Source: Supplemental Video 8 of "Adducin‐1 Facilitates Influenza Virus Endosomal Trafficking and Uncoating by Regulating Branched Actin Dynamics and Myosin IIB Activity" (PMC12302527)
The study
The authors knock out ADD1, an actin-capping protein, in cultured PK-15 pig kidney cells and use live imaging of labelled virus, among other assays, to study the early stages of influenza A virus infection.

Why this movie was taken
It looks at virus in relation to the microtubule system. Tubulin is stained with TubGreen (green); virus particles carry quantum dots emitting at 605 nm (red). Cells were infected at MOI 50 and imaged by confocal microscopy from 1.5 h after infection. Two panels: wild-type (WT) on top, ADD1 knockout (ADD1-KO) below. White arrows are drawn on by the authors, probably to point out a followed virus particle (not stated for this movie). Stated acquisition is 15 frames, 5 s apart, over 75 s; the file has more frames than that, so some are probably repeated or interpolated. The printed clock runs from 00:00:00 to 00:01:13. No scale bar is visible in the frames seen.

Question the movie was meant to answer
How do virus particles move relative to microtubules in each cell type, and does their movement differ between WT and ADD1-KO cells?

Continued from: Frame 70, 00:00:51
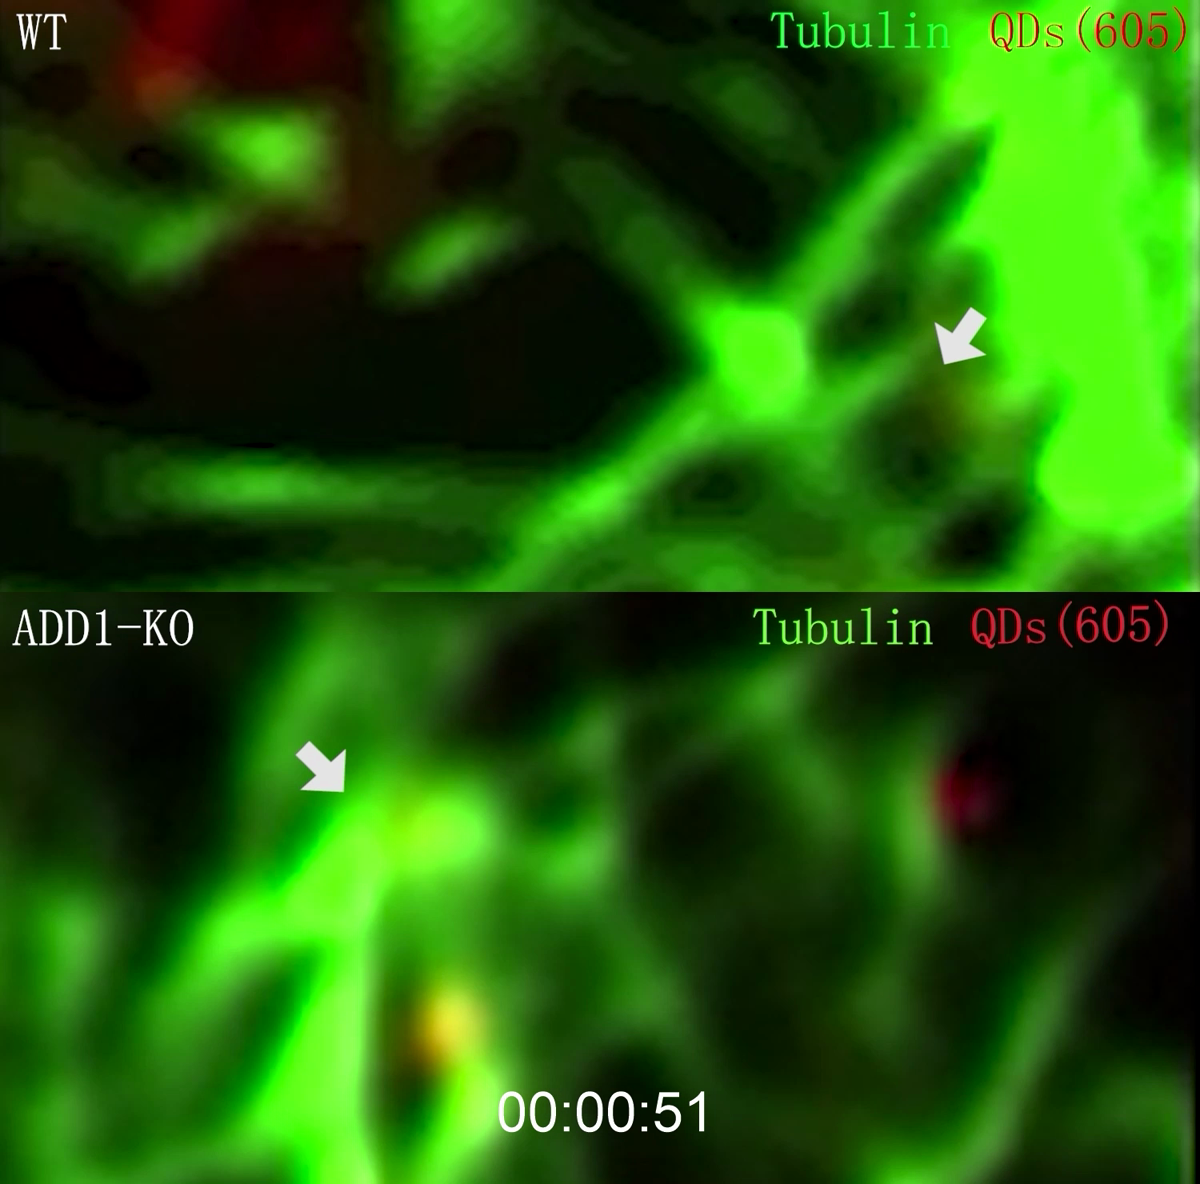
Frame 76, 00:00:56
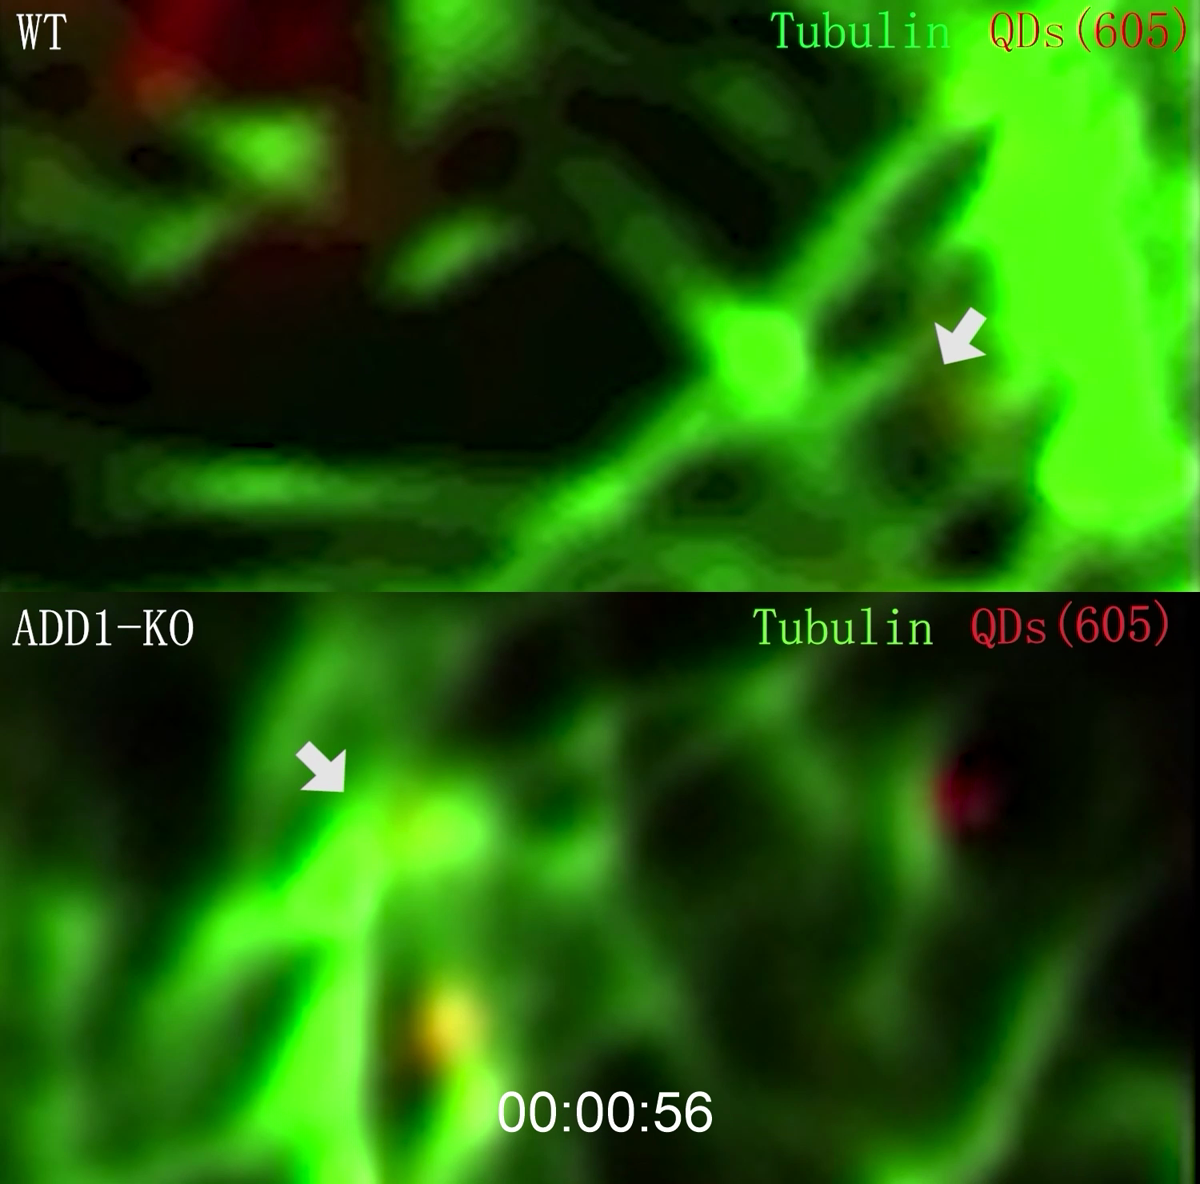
Neither cell shows virus movement over these five seconds. The followed WT virus stays just short of the dense tubulin region, beside the end of the strand from the junction, and the followed ADD1-KO virus stays mixed with tubulin on the bundle's shoulder, with its neighbours fixed too. The microtubules also keep the same shapes in both cells. Because they have remodelled at most true time points, the 51 s image has almost certainly been repeated, and the next one is due about now.

The stillness therefore adds nothing to the apparent confinement of the WT virus. It also leaves the small backward shift of the ADD1-KO virus resting on a single step, so opposing motors and tethering to reshaping tubulin both remain possible. It gives no evidence that virus has docked stably in either cell, or that losing ADD1 has stalled transport.

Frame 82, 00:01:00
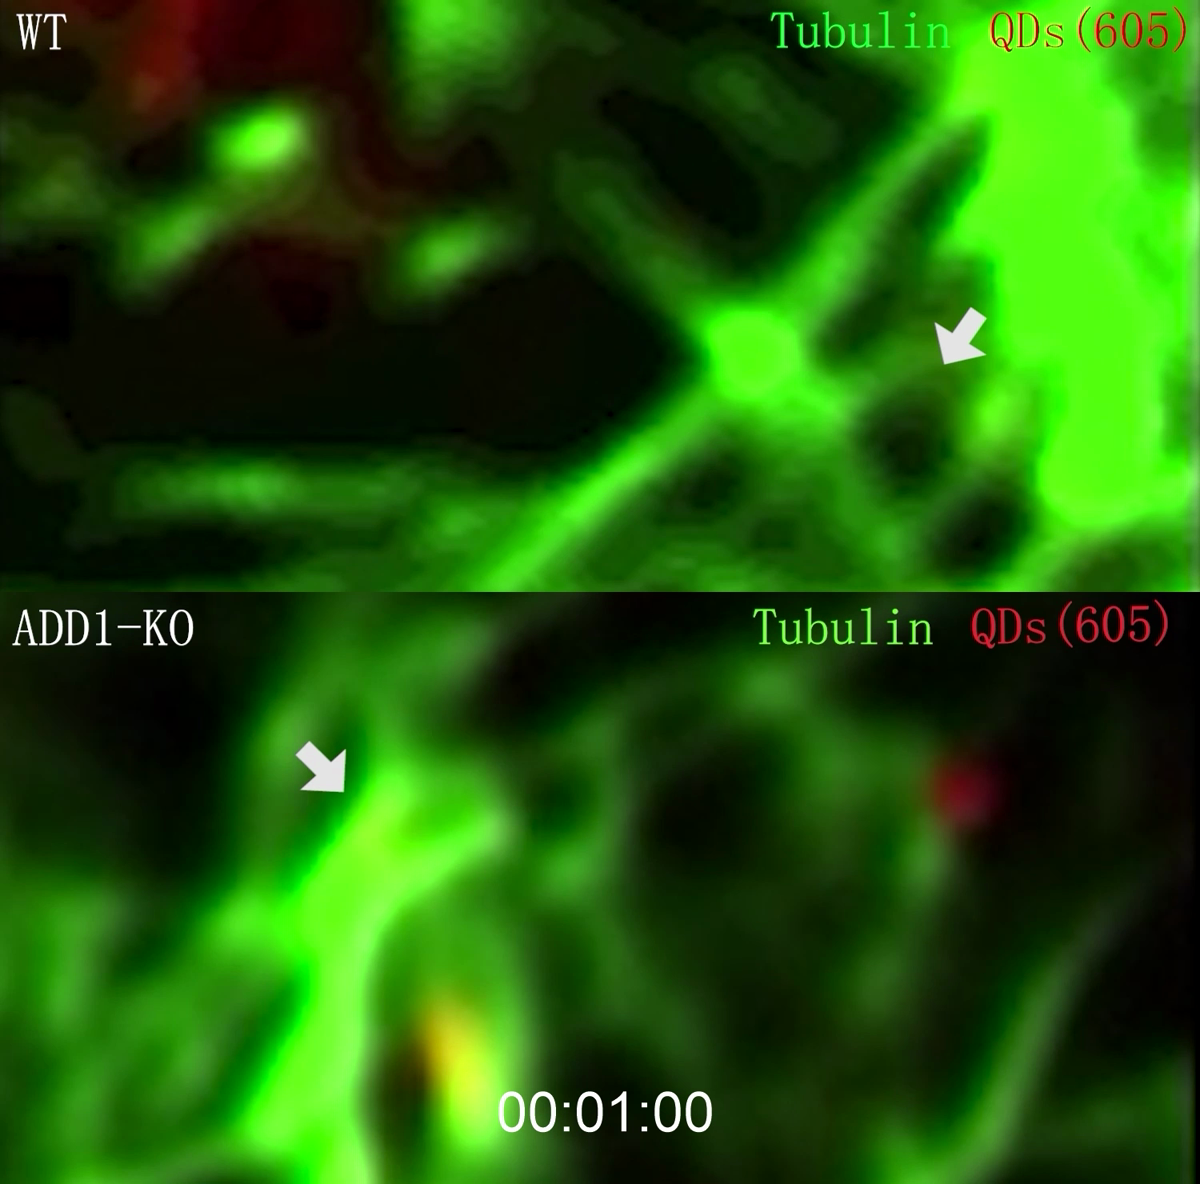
In the ADD1-KO cell, the followed virus may have moved back toward the bundle's body, so its behaviour there looks like short to-and-fro movement rather than steady delivery. At the 57 s time point, the bundle's shoulder opens into a fork and loses its mixed signal, while only a weak mixed signal remains on the branch nearest the arrow. Opposing motors or tethering to reshaping tubulin both fit, and focus loss is also possible. The neighbouring virus now overlaps a tubulin strand again and its signal stretches along it, so either the virus moved slightly or the strand swung back over it. The third particle stays put.

In the WT cell, the virus's faint spot beside the strand's end disappears, and a small tubulin patch at the rim of the dense region takes on a slight mixed signal. The virus may have taken a final short step inward, but focus loss would look similar. Both cells then show only the repeated image, with no clear ADD1 difference.

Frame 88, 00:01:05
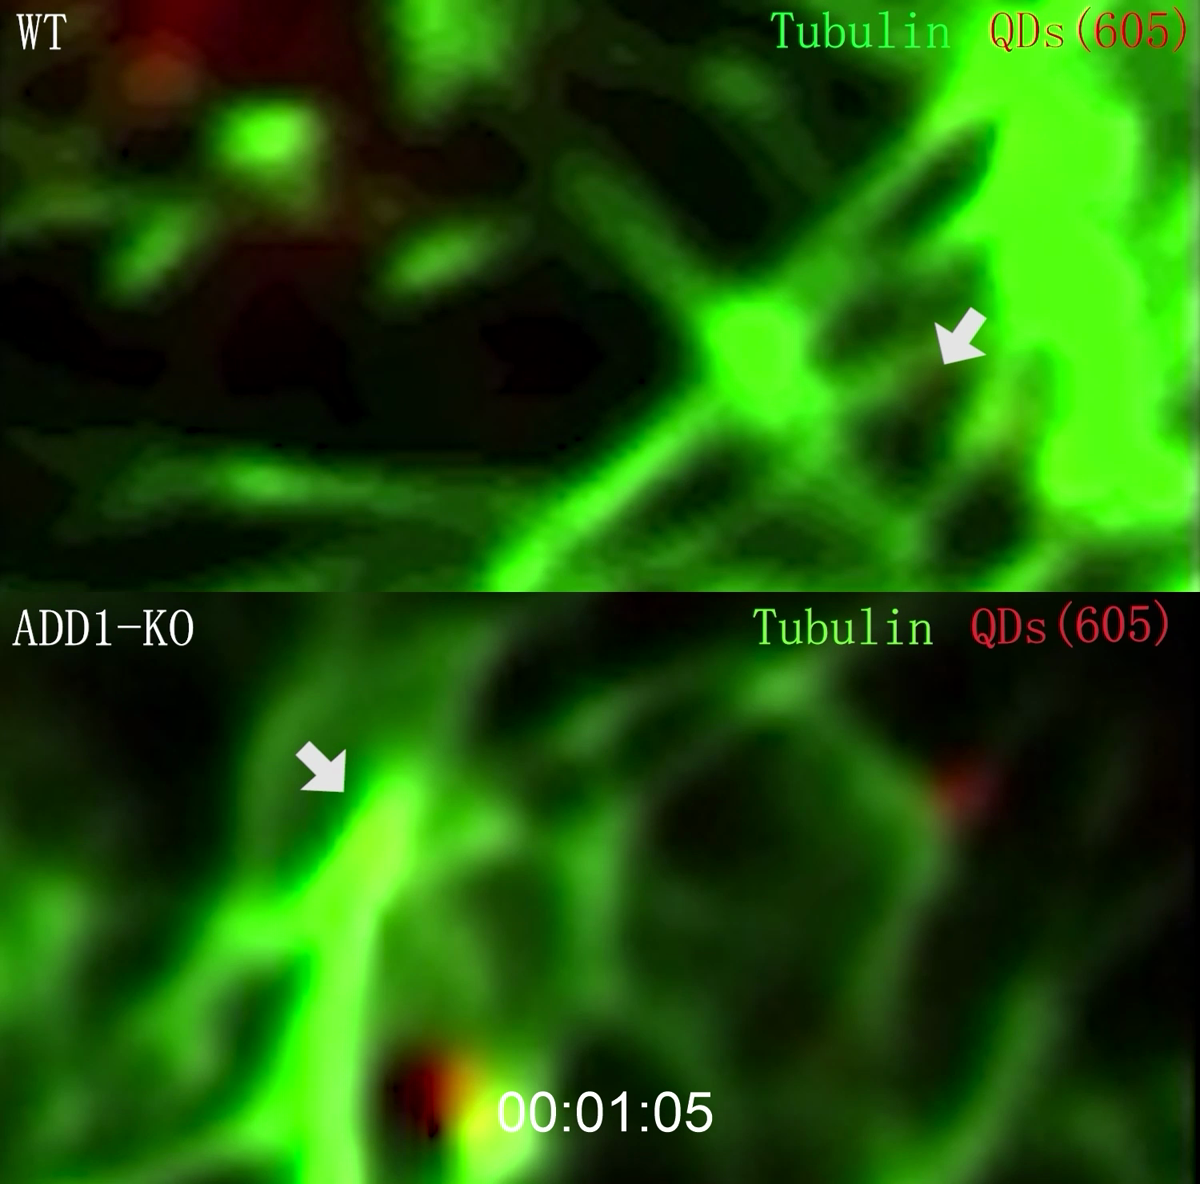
In the ADD1-KO cell, the followed virus is probably still associated with the dense bundle. At the new time point, near 61 s, the fork's outer branch fades while weak mixed virus and tubulin signal stays in the branch by the arrow, extending along its upper part. This favours retention over complete focus loss, but without a distinct spot, renewed motor movement cannot be claimed. The neighbouring virus moves again, more than half a spot width away from the bundle's tip, back near where it lay at about 42 s. It now lies mostly in the gap beside its strand, touching only the edge. Its to-and-fro path is thus real displacement rather than a strand simply sweeping across a fixed particle, though a motor and a moving tether both remain possible. The third particle stays put while a sharper strand now meets it.

In the WT cell, a very faint virus signal may have returned where the strand ends beside the arrow, with another trace at the dense region's rim. This weakens the final inward step suggested at 57 s; blinking or focus change could explain it. Both cells then show only the repeated image, so no clear ADD1 difference emerges.

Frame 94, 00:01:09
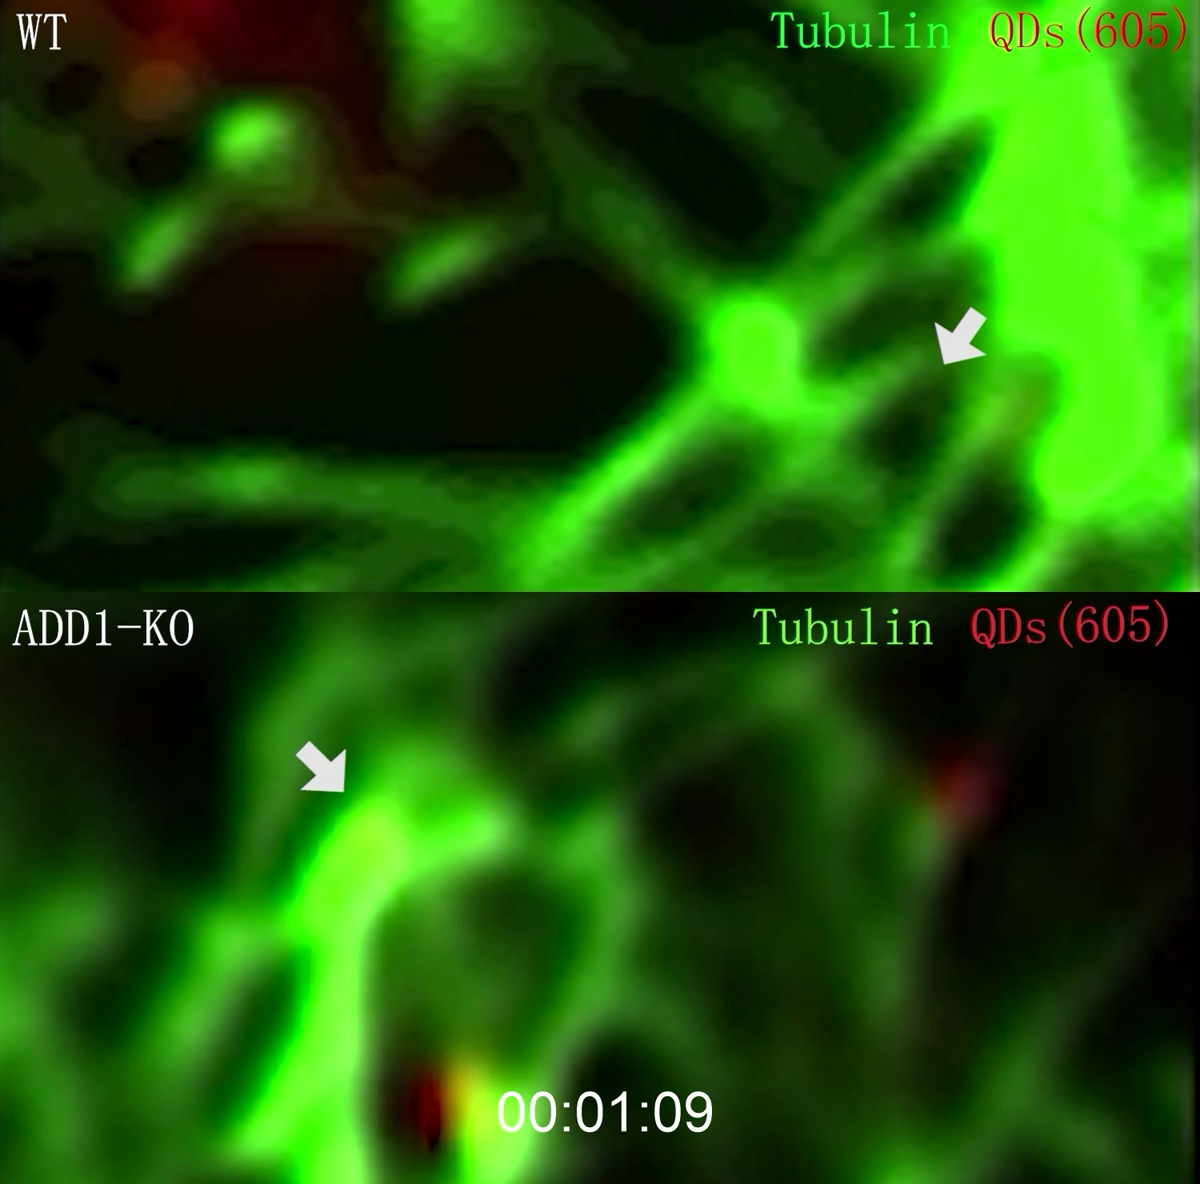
In the ADD1-KO cell, the followed virus probably remains on the dense bundle while the microtubules around it remodel. At the new time point, near 66 s, the bundle's tip bends and its faded outer branch returns as a bright arm, while the mixed virus and tubulin signal contracts to a patch near the fork, just below the arrow. Its persistence through this change favours retention, but the small shift could come from the bending bundle as easily as from a motor. The third particle keeps its place although the strand meeting it fades, and the neighbour stays in its gap, so neither tracks the microtubules closely.

In the WT cell, the faint signal beside the arrow is gone and the mixed signal at the dense region's rim is slightly clearer. A final inward step is therefore plausible again, though focus change or blinking could still explain it. The remaining images repeat this time point, and no ADD1 difference is resolved.

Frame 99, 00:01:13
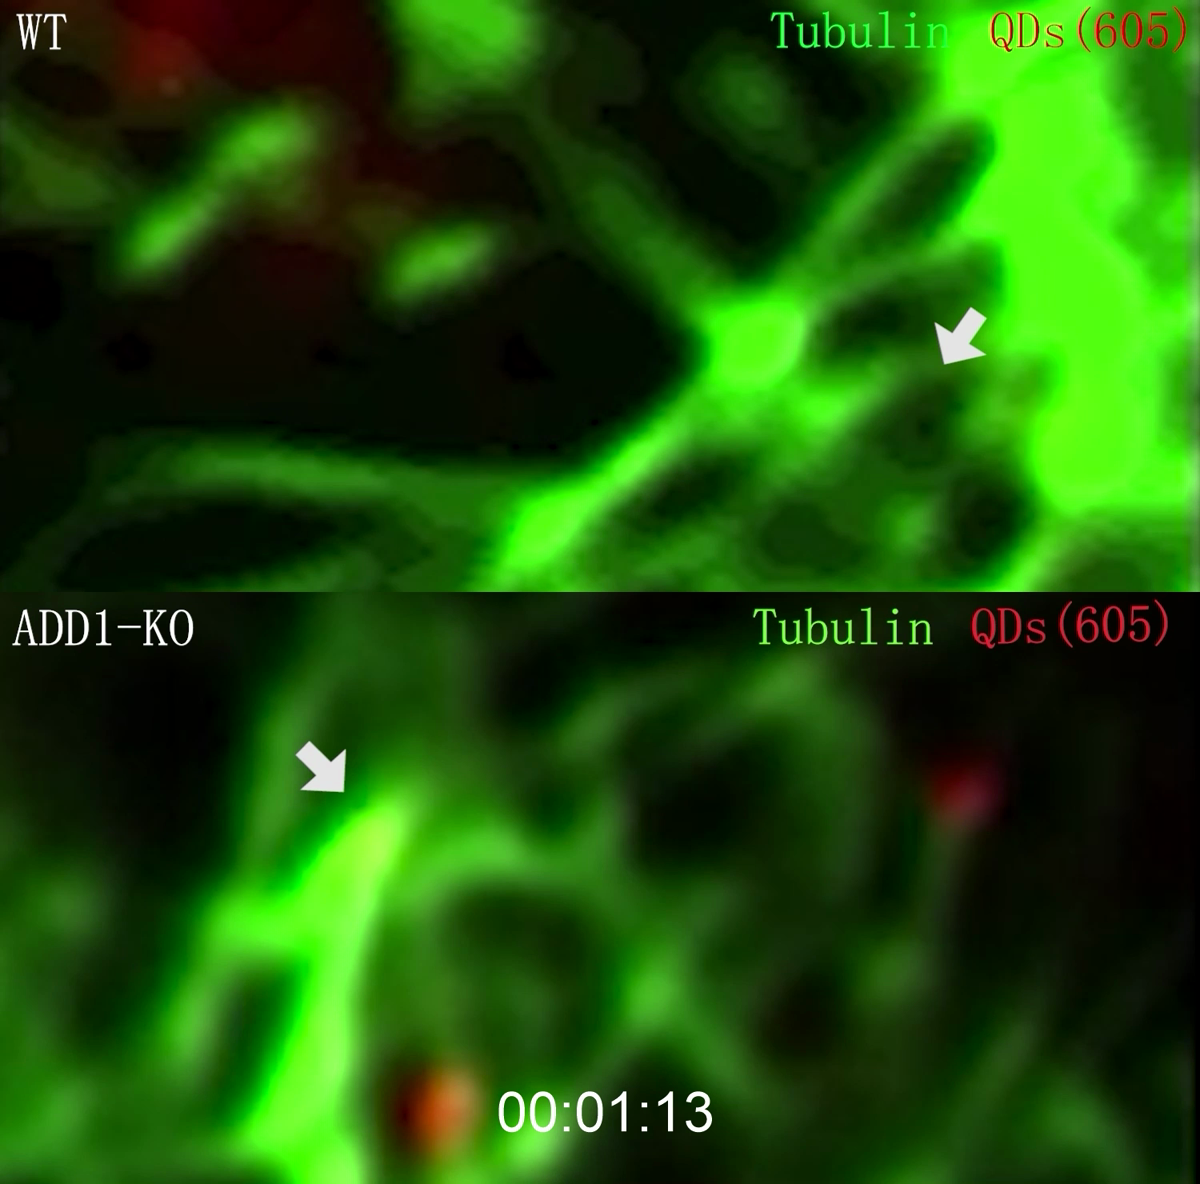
The followed ADD1-KO virus probably stays associated with the dense bundle to the end. At the last new time point, near 70 s, the bundle's tip straightens and its bright arm separates into a fainter arch, but mixed virus and tubulin signal remains in the tip beside the arrow, where it has been since 57 s. Its slight shift and elongation match the reshaping tip, so no motor step is needed. The neighbour near the bundle barely moves as its strand fades, and the third particle holds still.

In the WT cell, the mixed signal at the dense region's rim weakens as the strand beside it disappears, so the final inward step stays unproven. Loss of focus or masking by bright tubulin would explain this, and nothing in the movie reports fusion.

Overall, both viruses moved toward dense tubulin in irregular steps and became confained there, with no sign that loss of ADD1 stops this microtubule stage. The WT virus covered a longer path on its panel and probably switched tracks, but one followed particle per cell, without scale, cannot exclude a smaller effect of ADD1 on transport.

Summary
Influenza A virus must travel from the cell surface toward the nucleus. In other cells, dynein carries virus-containing endosomes inward along microtubules. Here, followed virus in both PK-15 cells moved in irregular steps toward dense tubulin, then became confined near it.

In the WT cell, the virus left a short tubulin segment (0–14 s), reached the long bundle by 19 s and was probably past the microtubule junction by 24 s, in a jump of four to five virus-spot widths. By about 28 s it was just short of the dense region, where it stayed faint and finally became unresolved.

In the ADD1-KO cell, the virus stayed nearly in place until 9 s, then stepped inward at every new image from 14 s and reached the dense bundle near 38 s. Mixed virus and tubulin signal shifted to and fro on the bundle until about 57 s, then stayed in its tip. Microtubules remodelled throughout in both cells, while each cell also held a virus that barely moved. Motor transport is probable for the larger steps, but carriage by moving microtubules remains possible.

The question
The movie answers partly how virus moves, and shows no evident failure of this stage without ADD1. Virus in both cells moves in irregular steps near microtubules, with a net approach to dense tubulin followed by confinement. In other work, influenza virus near the nucleus moves intermittently under both plus- and minus-end motors (discussed in PMC7872075), which would fit that ending. The clearest steps are 19–28 s in the WT cell and 14–38 s in the ADD1-KO cell; the frames at 0, 18, 33 and 51 s show the net change. The WT virus covers about ten spot widths to the ADD1-KO virus's five and arrives about 10 s earlier, largely through its single long jump. Spots are similarly wide in both panels, so magnification is probably similar, but one followed particle per cell, different starting positions, no scale bar and unseen paths between 5 s images prevent attributing this to ADD1. Inward movement without ADD1 appears possible; an ADD1 effect in the actin cortex, before virus reaches microtubules, would not show here.

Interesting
1. The ADD1-KO particle beside the dense bundle shifts about two spot widths one way along it (0–38 s), more than one width back by 51 s, then away again by 61 s, and stops. Opposing motors, or a tether to moving tubulin, could cause this. The displacement is fairly certain, the mechanism is not. Faster tracking with dynein or kinesin-1 inhibition would test it.

2. The WT microtubule junction condenses from an open fork (0 s) into a compact node by 14 s, swells briefly at 19 s and persists. The followed virus probably passes it between 19 and 24 s, so crossings may allow track switching. Confidence is moderate for the node, low for its role. Super-resolution tubulin imaging with many virus tracks would test it.

3. One particle in each cell stays nearly fixed for 73 s: the ADD1-KO particle bordering a tubulin-poor area, whose neighbouring strands change around it, and the bright WT particle far from the dense region. Such stalling therefore does not need ADD1 loss. Each may be held outside the cell or by cortical actin. Their stillness is clear, the cause a guess. Surface-accessibility staining and actin co-imaging, with and without actin disruption, would distinguish these.

